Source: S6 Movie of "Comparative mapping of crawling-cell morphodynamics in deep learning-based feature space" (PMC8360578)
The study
The authors train a neural network on outlines of migrating cells (Dictyostelium, HL-60, fish keratocytes) and use its shape features to compare real cells with a phase-field computer model of a crawling cell.

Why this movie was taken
It sets a real cell beside simulations. Left, greyscale: an aggregation-stage Dictyostelium AX4 cell (starved 3.5 h) migrating freely on uncoated coverglass; according to the methods, Dictyostelium cells expressed Lifeact-mNeonGreen (F-actin marker) and this stage was imaged every 5 s. Right, top and bottom: simulated cells labelled Score-D Rank1 and Rank2, the two parameter sets whose time-averaged shape features were nearest the Dictyostelium average. Colours are model variables, not stains: U (green) and V (red) form an excitable network for local protrusion signals; W (blue) is a bistable polarity variable that pushes the edge outward. Scale bars 10 µm. No clock is shown; whether the panels share one time scale is not stated.

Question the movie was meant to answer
How do the shape changes and movement of the simulated cells compare with those of the real cell?

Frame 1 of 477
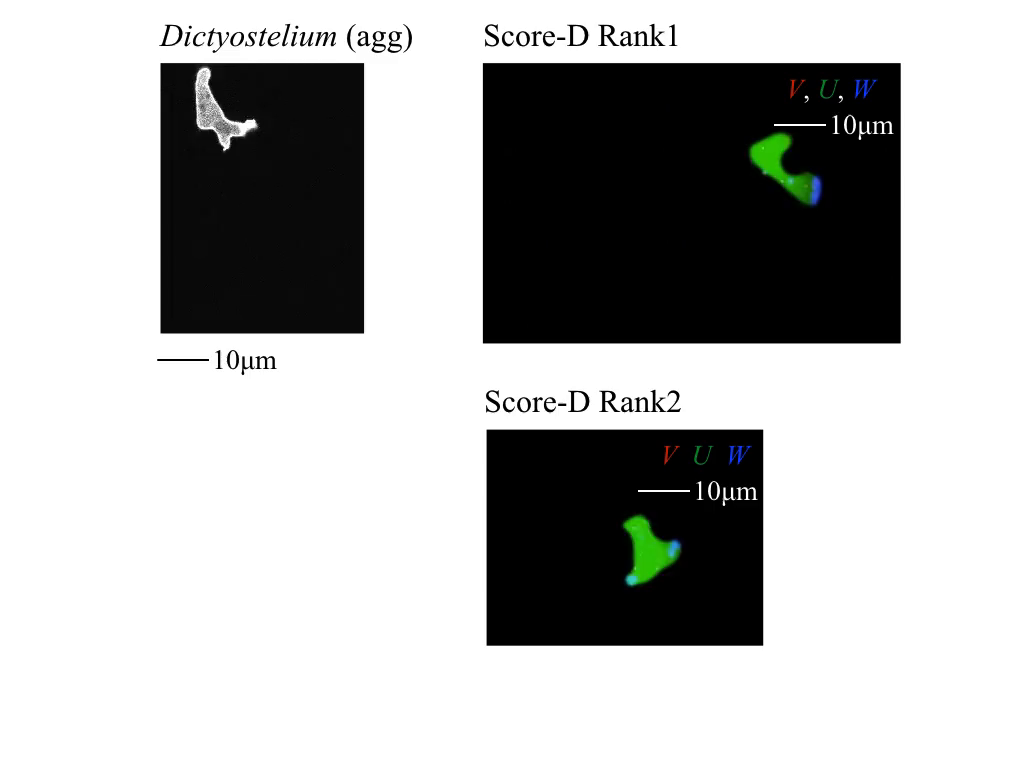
A starved Dictyostelium cell crawls by pushing out pseudopods, where Ras/PI3K-type signals are known to trigger branched actin assembly, while myosin-driven cortical contraction pulls in the rest. Such cells become elongated and polarised as starvation proceeds, with new pseudopods often arising by splitting of an existing front [PMC2668753]; after only about 3 h, however, cells can still lack a stable front and extend pseudopods from any region [PMC7725310]. This cell, starved 3.5 h, could be either: its Lifeact signal outlines the actin cortex and is strongest in short projections at one end, which fork away from a long body ending in a blunt lobe. The fork is probably the front, but one frame cannot show direction.

The simulations reduce this machinery to an excitable pair, U and V, that fires local protrusion signals, and a bistable polarity variable, W, that drives the edge outward. The test is whether these rules reproduce the real cell's shape changes and movement, not only its average shape.

Rank1 now holds one W cap at the tip of one arm, with U lower beside it than in the opposite lobe, so it has a single dominant front. Rank2 has W at two of its three corners, so two would-be fronts coexist, and probably compete, while U fills the body. V is not evident in either, so neither shows an obvious V-rich excitation.

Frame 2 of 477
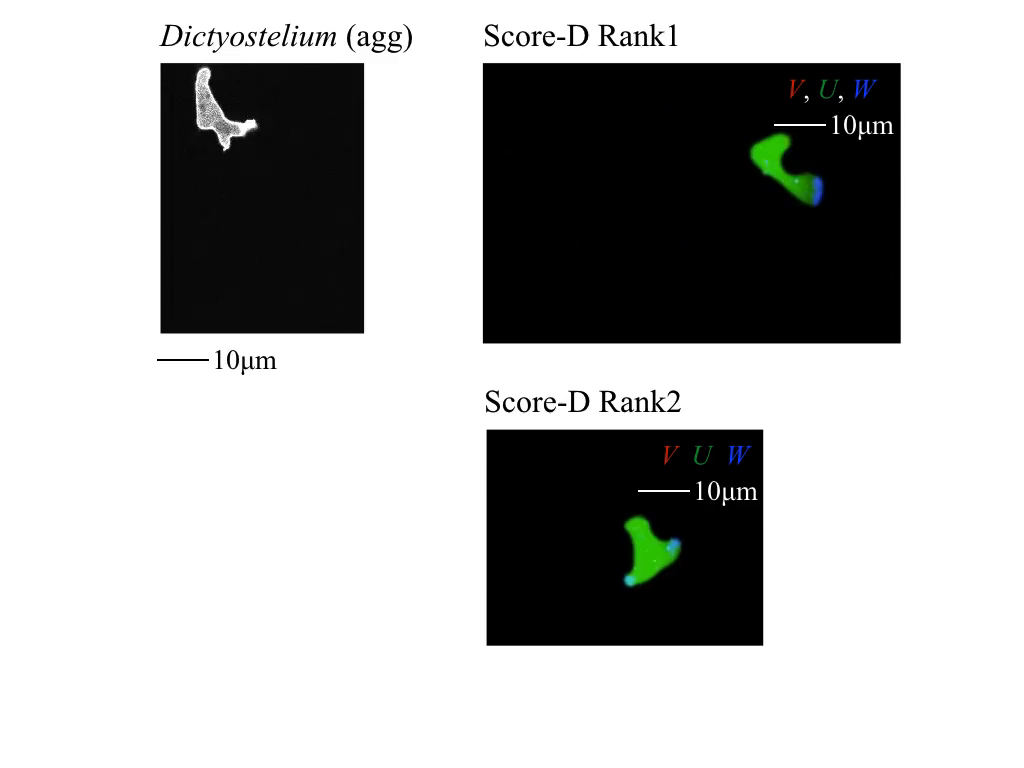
The Dictyostelium cell does not change, because this frame repeats the same recorded image: outline and Lifeact pattern are identical. The stillness therefore says nothing about its actin dynamics, and the likely front remains unconfirmed.

The simulated cells do advance by a small step while keeping their organisation. Rank1 retains its single W cap and Rank2 its two W patches, with at most a slight outward shift at their edges, too small to call a protrusion. The persistence of W fits its bistable rule, in which a patch sustains itself once switched on, but one step is weak evidence. Neither of Rank2's rival fronts has won. The tiny specks inside both bodies differ between the frames and are probably model noise that fails to grow into a new W domain.

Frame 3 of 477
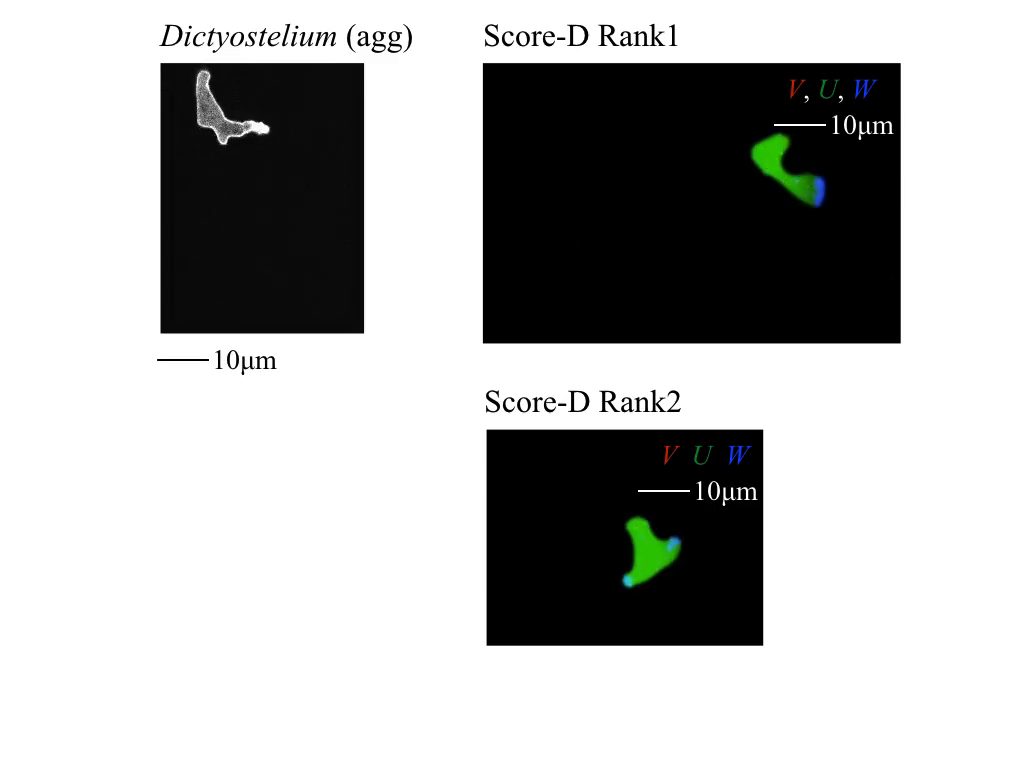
The Dictyostelium cell is now choosing between the two branches of its fork. One pseudopod lengthens by roughly 2-3 µm behind a dense Lifeact-bright knob, which was already there before the advance, so F-actin is concentrated where the edge moves, probably through continued branched assembly. The sister branch shortens by about 1 µm into a blunt stub. It also looks dimmer inside, but so does the whole cell interior, so this dimming is mostly a change of display and is not good evidence of local actin loss. Cortical tension probably pulls the stub in; competition for shared signals or actin could explain the pairing, but the frame cannot prove it. The blunt lobe's far end also draws in slightly, which supports the fork being the front.

The simulated cells barely change. Rank1's W cap edges slightly outward, and Rank2 keeps both W patches, so its rival fronts remain unresolved.

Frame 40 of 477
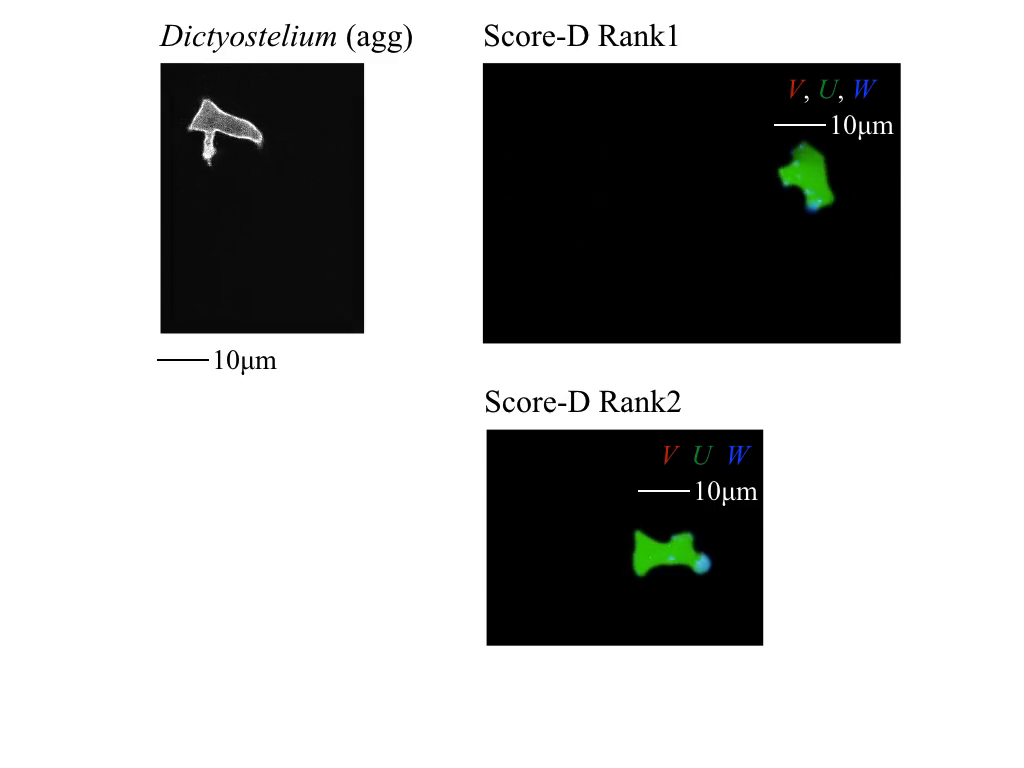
The Dictyostelium cell abandons the front it seemed to have chosen and builds new ones near its old rear, so the earlier guess that the fork's winner would lead was wrong. The long pseudopod thins into a hooked tip, fills with cytoplasm and stalls, while the blunt lobe retracts about 5 µm, probably by myosin-driven contraction. A Lifeact-rich projection then erupts beside that lobe and thins, and before it has gone a second, narrow one about 6 µm long grows from the flank. The two coexist, so the second is a separate front. Fresh excitation away from the old front probably restarts actin assembly there.

The simulations also switch fronts. Rank1 shows a short V flare inside its W cap, over a U-poor zone; the cap then breaks up and fades while a flank patch grows and pushes out a bump. That patch later weakens too, leaving W mainly at the opposite end of a shorter body. Rank2's first dominant patch collapses and its arm retracts, while W on the other side builds a rounded knob. W domains are therefore self-sustaining only for a while, matching the real cell's turning by front replacement. V is not evident in Rank2.

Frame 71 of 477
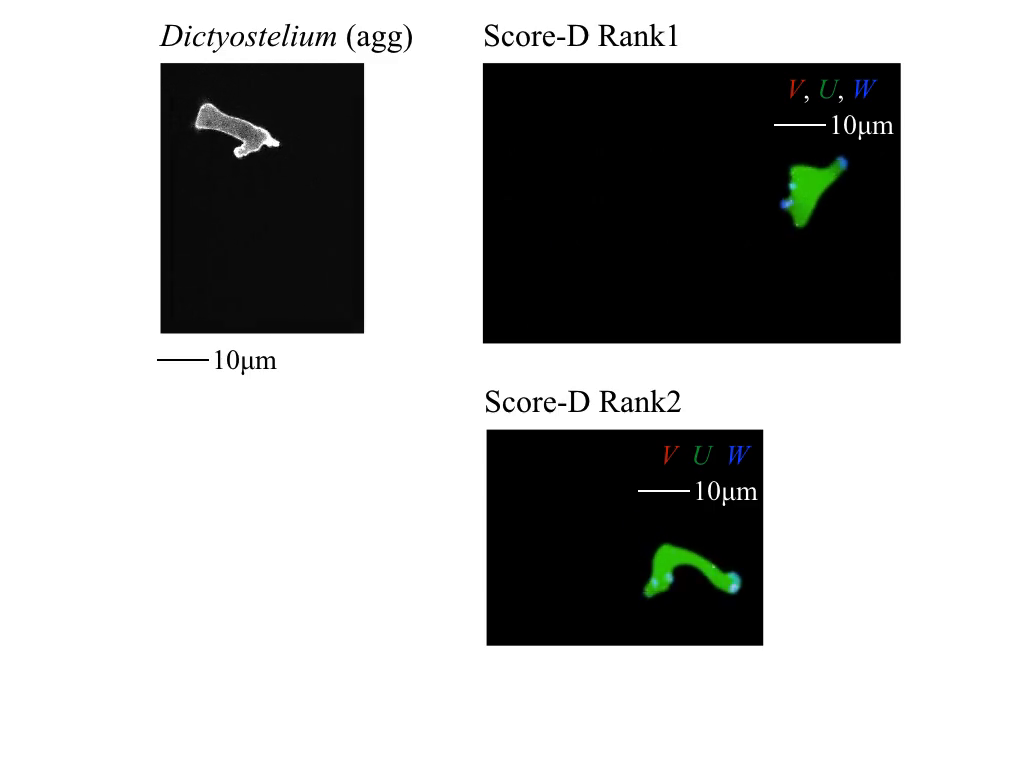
The Dictyostelium cell returns to its old front, so my reading that it had abandoned that end was premature. The flank pseudopod shortens, briefly re-extends, then disappears into a smooth side; its actin was probably disassembling under cortical tension, perhaps because it never gained lasting adhesion or signal support. Only late in the interval does Lifeact brighten at the hooked end, which then forks into two F-actin-rich projections and advances about 3 µm. The opposite end draws in slightly, consistent with it being the rear.

Rank1 switches fronts again: its terminal W cap breaks up and that end tapers, while a new patch draws out a narrow arm on the far side and smaller W patches persist on the flank, possibly fragments of the old cap. Rank2 instead keeps its W knob and gains a second front near the other end. The two stretch the body into a thin arch, probably because area conservation must supply both, and the newer front is now splitting. Here neither has won.

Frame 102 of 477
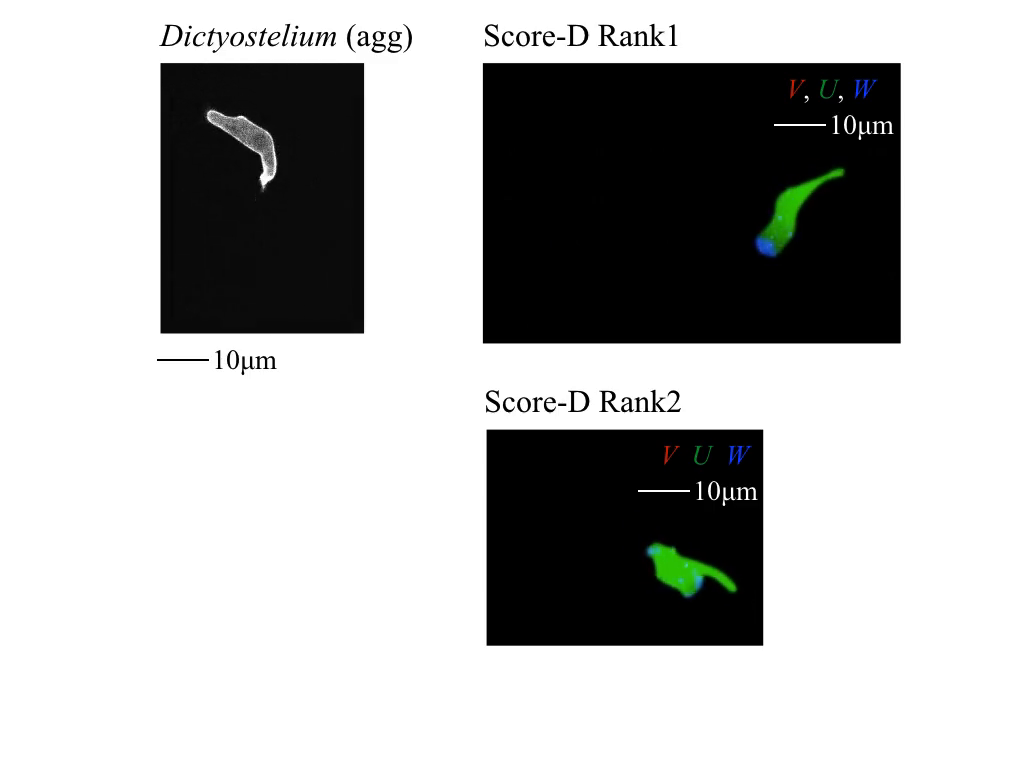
The Dictyostelium cell turns by replacing its front, at the end that led before. Both fork branches first draw back into a compact, Lifeact-bright cap, while a narrow projection grows from the flank and then shrinks to a bump. As it shrinks, a new pseudopod pushes out from the cap almost at right angles to the body. Cytoplasm fills it behind an F-actin-rich tip, bending the cell and carrying the front about 7 µm, while the opposite end narrows and draws in by about 2 µm. Contraction there probably helps drive this flow. Renewed growth at this end strengthens the view that it holds a lasting polarity bias.

Rank1 reaches a clearer polarity: W persists at both ends for a time, then fades from the narrow arm as the opposite cap enlarges and advances. V tints that cap shortly before it wins, and the cap stays whole, so here V accompanies selection, not splitting. U is low behind the cap, and the former front becomes a thin tail. Rank2's W knob also loses, leaving its arm as a tail, but two W patches now sit on different sides of the body, so competition continues.

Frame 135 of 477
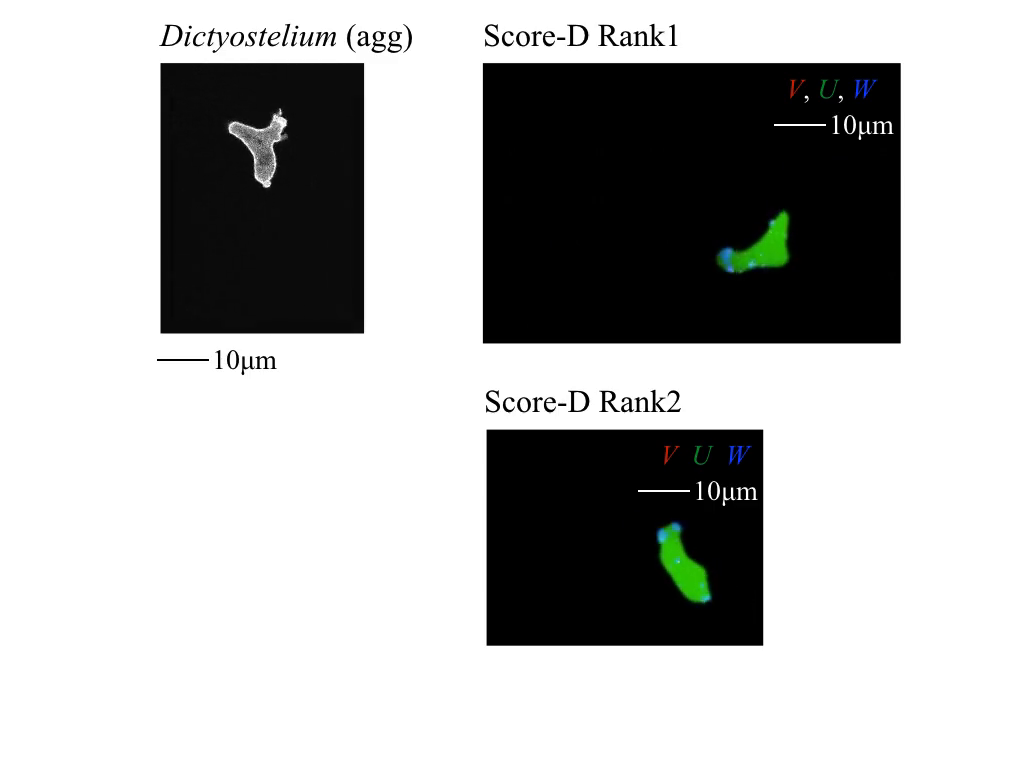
The Dictyostelium cell again builds a front away from the leading end, which weakens my claim of a lasting polarity bias. That end keeps remodelling small F-actin projections but gains almost no net ground, while the opposite end draws in by about 4-5 µm, probably through cortical contraction. Late in the interval a Lifeact-dense pseudopod erupts from the convex flank, grows about 5-6 µm and sprouts fine spikes, making the cell Y-shaped. Its sudden onset suggests a new excitation triggering actin assembly; neither front has yet won.

Rank1 resorbs its tail, and V flares strongly in the W cap where U is low. The cap then divides into two corner fronts, possibly because of that firing; after coexisting, one enlarges and draws out an arm while the other fades. V returns in the winner just before its W begins to divide again. That resembles pseudopod splitting and selection. Rank2's end patch first grows and its tail shortens, but W then shifts to the opposite end before returning as paired patches, so its polarity stays less persistent.

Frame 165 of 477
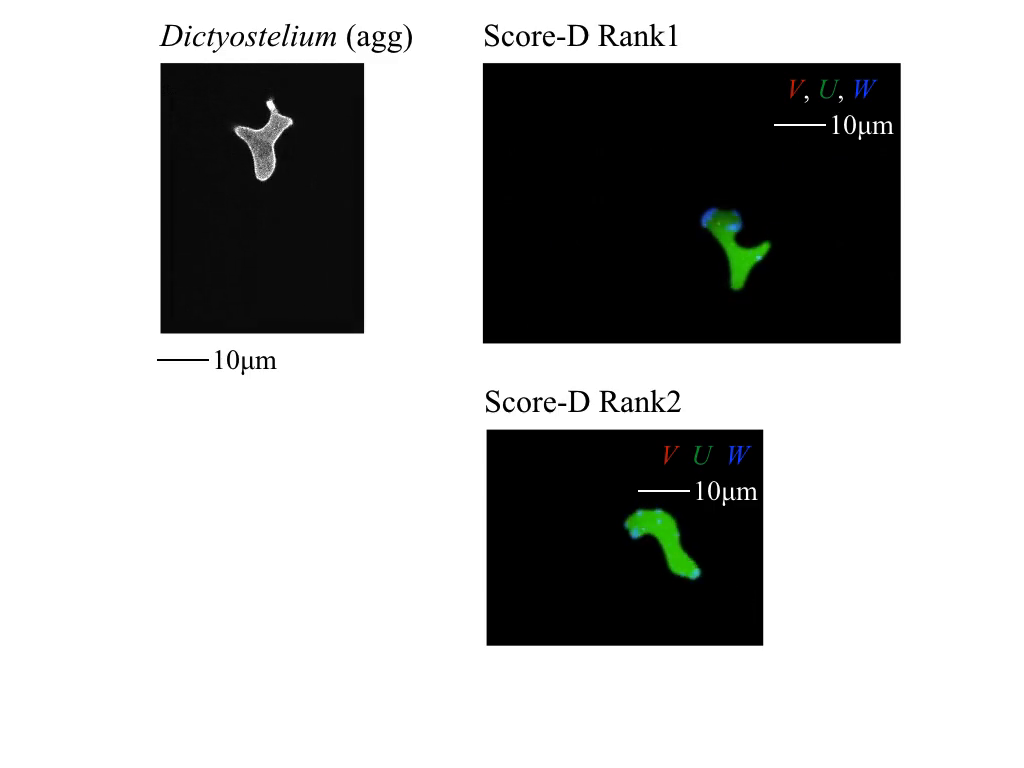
The Dictyostelium cell shares its activity between two fronts before favouring the flank pseudopod. That branch keeps producing short-lived Lifeact-rich spikes, then forks into a knob-tipped projection and a blunter corner, gaining only about 2-3 µm. The previously active end is not passive: it fires twice, first as a spiky tuft that turns it slightly and later as a broad, bright ruffled edge, and only then becomes smooth and draws back by 1-2 µm. The third arm narrows to a point. Branched actin assembly is probably concentrated in the flank branch by the end, while cortical tension reshapes the others. Refiring of the rival and the small net advance suggest selection is incomplete.

Rank1's cap divides, V flares at both corners once they have parted, and the patch that first dominates loses: W strengthens in its sibling, which extends on a neck and advances about 5 µm, then splits again over a U-poor zone. The losing corner becomes a tail, so early patch size does not settle the winner.

Rank2 also selects one of its paired fronts, which curves the body as it extends. W then returns at the opposite end while the front's patch fragments, reopening competition.

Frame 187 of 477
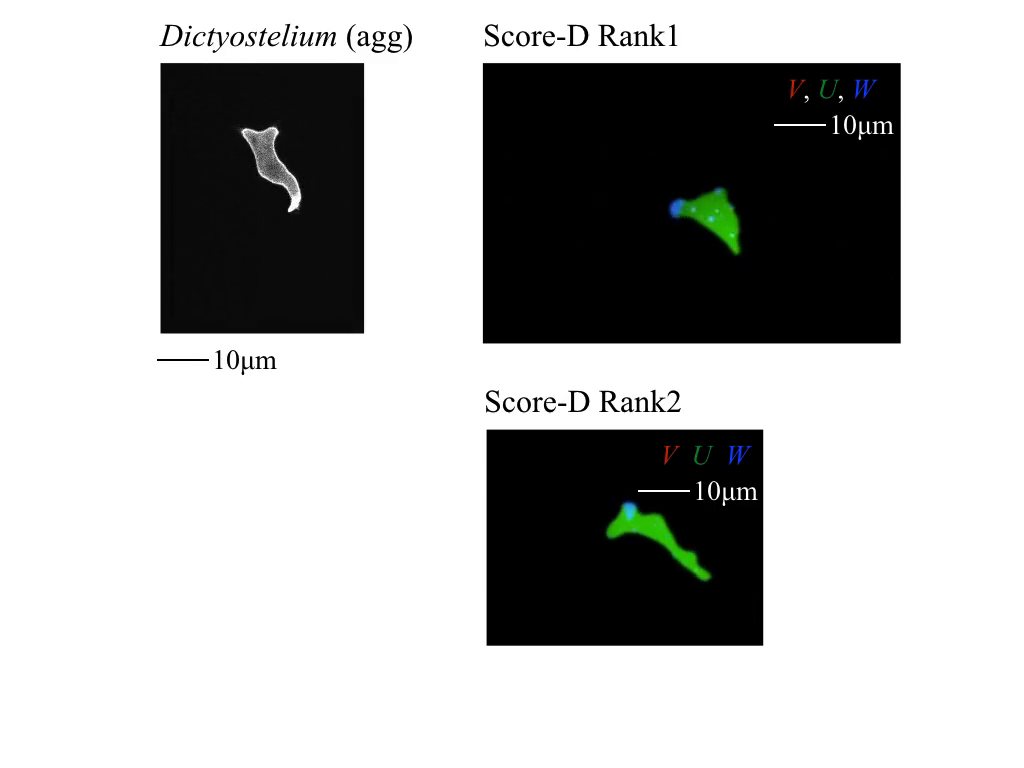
The Dictyostelium cell reverses its front to the blunt lobe that had just gone smooth, so the flank pseudopod's lead was brief. That pseudopod loses its knob and hooks sideways without much advance. The lobe then swells abruptly with dense Lifeact, starting along its side, probably a new excitation setting off branched actin assembly, and extends about 8 µm. As it grows, the flank pseudopod shrinks by about 5 µm to a corner, and the Y-shaped cell straightens around its new axis. Lifeact brightness then retreats to the narrow leading tip. Cortical contraction behind probably helps move cytoplasm forward, while growth at the new front may divert actin or signals from the old one.

Rank1's W cap has already separated into patches when a strong V flare lights several of them; smaller patches follow, then one survives strongly, pushing out a knob while the old forked tail merges and retracts. V therefore does not start this break-up. In Rank2, the rival W at the far end first draws out a thin arm, then fades. W also leaves the leading tip as a neighbouring patch strengthens, so the winner is a new sideways front.

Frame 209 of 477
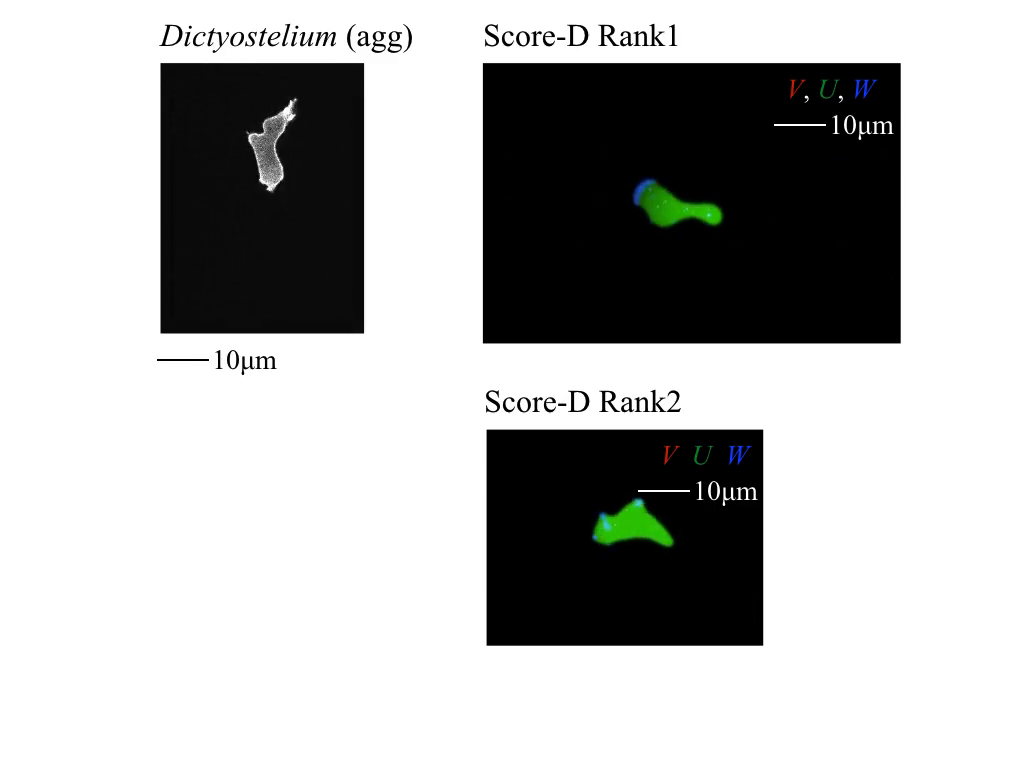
The Dictyostelium cell reverses again, so the blunt lobe's takeover was short-lived. Its advancing tip first stalls and draws back, while a Lifeact-rich projection beside it broadens that end into a spiky front. As this actin shrinks to small spots, one corner of the opposite end sprouts a narrow projection, swells into a bright knob and extends about 7 µm to a ragged F-actin tip. The two ends overlap only briefly as fronts, which suggests competition for shared signals or actin, or simply a new excitation as the old one expired. Cortical contraction probably pulls in the former front.

Rank1 shows a V pulse within its W knob; W then spreads into a crescent and splits in two over a U-poor zone. One patch survives and advances while the rear narrows to a tail. Repetition strengthens the link between V firing and front splitting.

Rank2's sideways front loses W almost at once to a neighbouring corner. That patch later fragments as W returns at the old site, while the long tail retracts by nearly 10 µm.

